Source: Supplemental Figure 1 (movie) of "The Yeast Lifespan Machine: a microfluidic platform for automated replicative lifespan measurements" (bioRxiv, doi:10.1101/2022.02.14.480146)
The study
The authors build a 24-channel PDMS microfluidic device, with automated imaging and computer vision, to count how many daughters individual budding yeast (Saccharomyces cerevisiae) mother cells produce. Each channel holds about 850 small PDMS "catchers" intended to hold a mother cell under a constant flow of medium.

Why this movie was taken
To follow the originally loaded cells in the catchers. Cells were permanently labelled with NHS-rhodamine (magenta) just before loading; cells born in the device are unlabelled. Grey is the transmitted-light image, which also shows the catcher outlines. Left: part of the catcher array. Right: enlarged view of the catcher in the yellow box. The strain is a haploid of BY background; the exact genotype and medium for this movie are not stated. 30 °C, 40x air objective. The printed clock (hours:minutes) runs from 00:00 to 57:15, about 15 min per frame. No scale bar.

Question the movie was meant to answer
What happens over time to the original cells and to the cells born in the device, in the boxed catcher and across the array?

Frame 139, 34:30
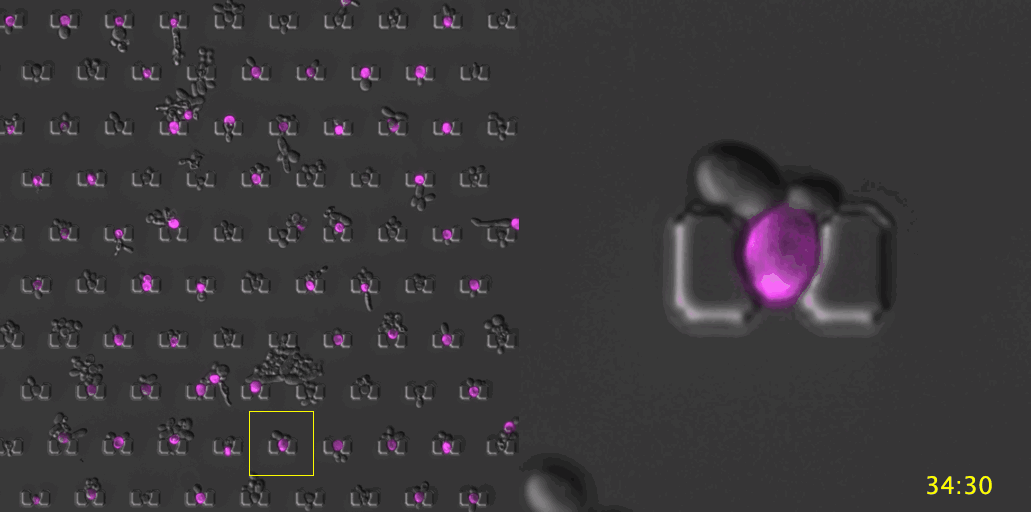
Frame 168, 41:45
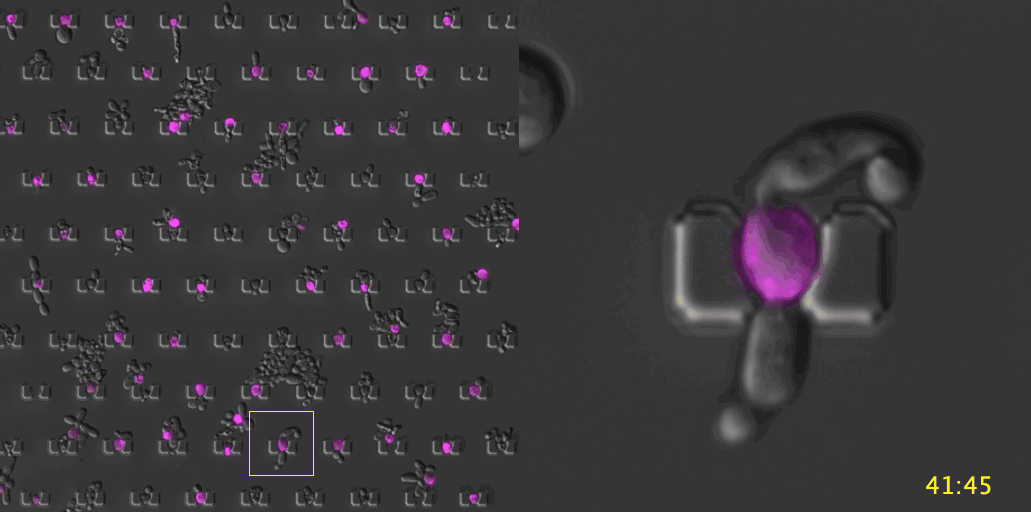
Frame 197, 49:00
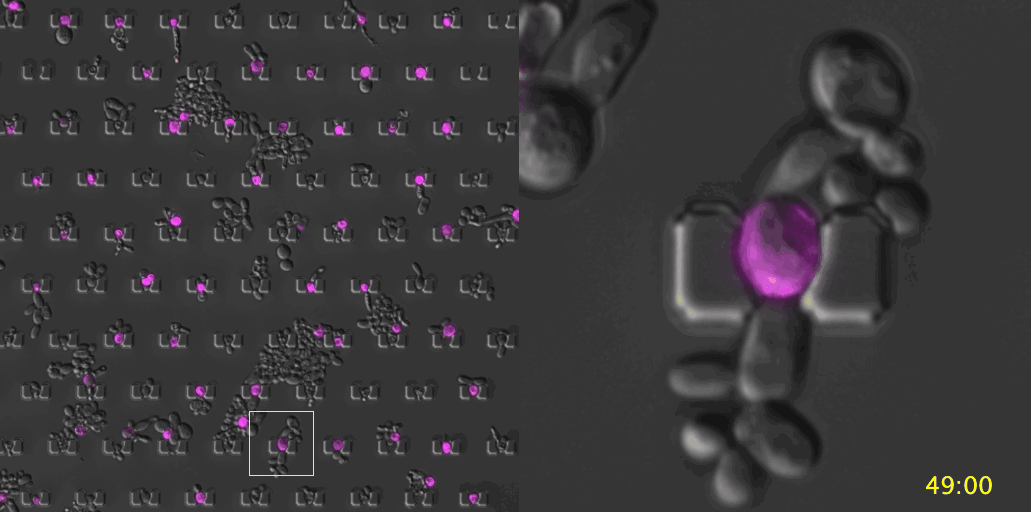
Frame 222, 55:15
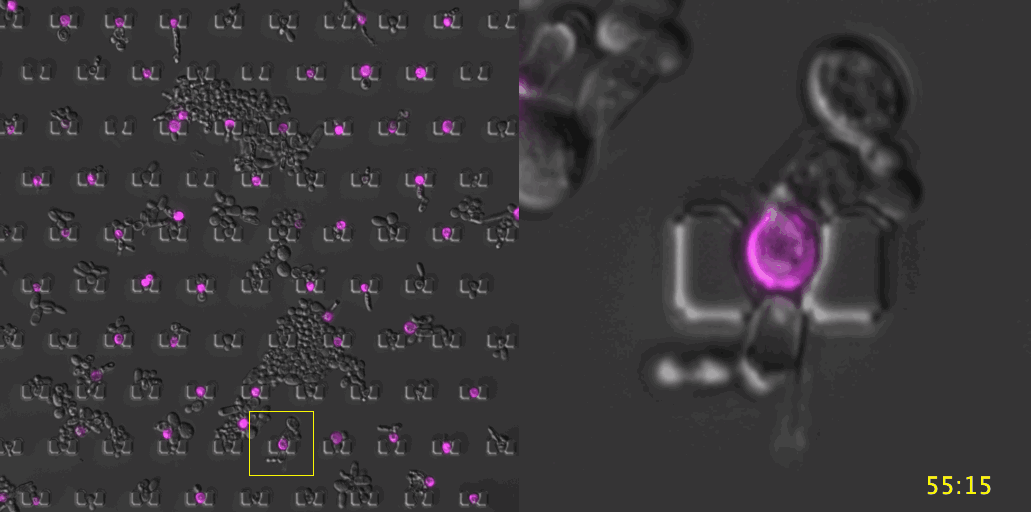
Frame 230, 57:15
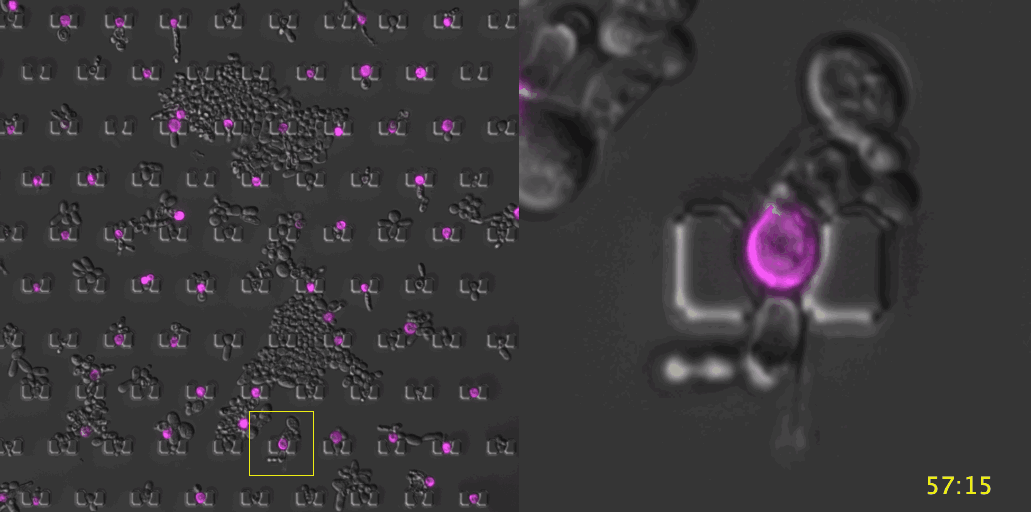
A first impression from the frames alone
Founder and one attached cell collapse in the same interval, while the other attached cell survives about three hours and still buds. Seen: between 49:00 and 49:15 the founder shrinks and the tapered cell touching her mouth side crumples. The outlet rod keeps its body and makes a new bud from about 50:45 to 52:00, then fades at 52:15. Inference: the crumpled cell may have shared cytoplasm or an open neck with the founder, so that one membrane failure killed both, while a septum sealed the rod. If so, incomplete cytokinesis in old mothers couples the death of mother and daughter, and the degree of sealing decides whether the daughter lives. One event cannot exclude coincidence or a local insult.

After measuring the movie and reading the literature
Old yeast and one attached daughter collapse together
When an old yeast mother died, one daughter still joined to her collapsed in the same 15-minute interval while another lived about three hours more; a shared collapse was seen in 4 of 14 mother deaths that could be scored (one of the four weak), and whether the pair shared cytoplasm is untested.

The decisive test, whether founder and daughter shared cytoplasm, cannot be run on this movie: it has no cytosolic, membrane or septum marker. What follows separates the seen event from that cause.

Seen: between 49:00 and 49:15 the labelled founder contracts by 23% in area with its total label unchanged, and the tapered unlabelled cell at her mouth side crumples in the same interval. Focus, drift, catcher wall and neighbour are steady. The outlet rod's bud keeps growing through that interval and the rod makes another from about 50:30. At 52:15 rod and bud collapse together. A large oval beyond the tapered cell survives to the end.

How general is it? I inspected 18 founder events in the array; 14 could be scored. An attached cell collapsed in the same interval in 4 (boxed, frames 156 and 182, and weakly 184), not in 8, and 2 were ambiguous. So joint collapse is not the rule. The 8 may include cells that merely touch the founder, but attached rods at frames 126 and 189 clearly lived on. The frame 156 case is an ordinary growing bud; at frame 182 a chain of cells appears at the founder in the same frame, so mechanical insult is possible. Scoring was by eye and unblinded.

My best explanation remains an open or weakly sealed neck, about 52%. The history argues both ways. The tapered cell stayed joined for about 14 h from its start as an elongated bud and tapers smoothly into the founder. Yet it formed its own progeny, and the founder began the rod while it was attached; both normally follow completed cytokinesis. Measurements against: two other regions in the catcher also changed more than usual at frame 198, a second founder elsewhere collapsed in that frame, and at frames 161-162 neighbours changed after, not with, the founder. A sealed daughter damaged at the neck, or a local insult, therefore stays open.

The source paper does not describe this. Fig. S1, the only figure of this experiment, is a still at 08:00 and presents the catcher as washing daughters away; late frames differ. The nearest paper opened is Crane et al. 2019: old mothers arrest for hours with a persistent bud neck and may die before separation. A mother dying with an unfinished bud is thus expected. What is left as new is one clear case of a long-attached daughter, itself having divided, collapsing with a mother that had budded again. One-minute imaging with cytosolic photobleaching and a septum marker would decide it.

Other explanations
1. Sealed but adherent daughter torn or damaged at the neck by the founder's lysis or wall contraction: about 20%. For: debris at the junction; at frames 161-162 neighbours change one to several frames after the founder, as spread of damage would give. Against: the rod, pressed to the same founder, lived.
2. Local insult or shared sickness: about 17%. For: two founders collapse at frame 198; at frame 182 a chain appears beside the founder in the very frame of collapse. Against: no field-wide change, oval and rod alive.
3. Coincidence: about 8%. Rough hazard from this one catcher: 2 attached-cell deaths in about 40 cell-hours, about 1% per interval per cell, about 4% for three cells; about 0.3 joint events would be expected over 14 founders with two neighbours each, against 3-4 seen. The hazard comes from two deaths and scoring was unblinded, so this is weak (inference).
4. Focus, display or tracking artefact: about 3%.

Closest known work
Nearest: PMC6850777 (Crane 2019; opened). Same: late-life mothers arrest for hours with an attached bud, the Myo1-marked neck persists, and some die before the daughter separates. Left as new: whether the attached daughter collapses in the same interval, and a daughter that stays joined while the founder buds again; neither was in the passages read.
PMC6744273 (opened): most aged mothers die unbudded in G1, which makes a joined dying pair the minority; no test of neck sealing.
PMC11657196 (opened): similar chip, death is flattening of the mother; fate of attached daughters not found in passages read.
PMC3493551 (opened): device and daughter removal; nothing found on joint death.
PMC8471060, PMC11433133 (abstracts only): septum and septin biology.

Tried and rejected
The first founder-collapse detector missed the boxed founder (positive control failed). A relaxed version finds it at frame 198 among 21 candidates, some of them tracking errors (for example 88,382: an outlet daughter dies alone while the founder stays large). It missed frame 156, found by eye. The array count was then made on 18 inspected events, unblinded, at about 8 px per cell, and cannot tell attached from touching; it is a count of inspected cases, not a rate. My first draft listed 3 extra joint cases against "at least 2" exceptions; the full table gives 8 without joint collapse, so the claim is narrowed. A whole-field flow or focus event at frame 198 is rejected; a local one is not. Ten literature searches found no paper on simultaneous collapse, in openly licensed titles and abstracts only.

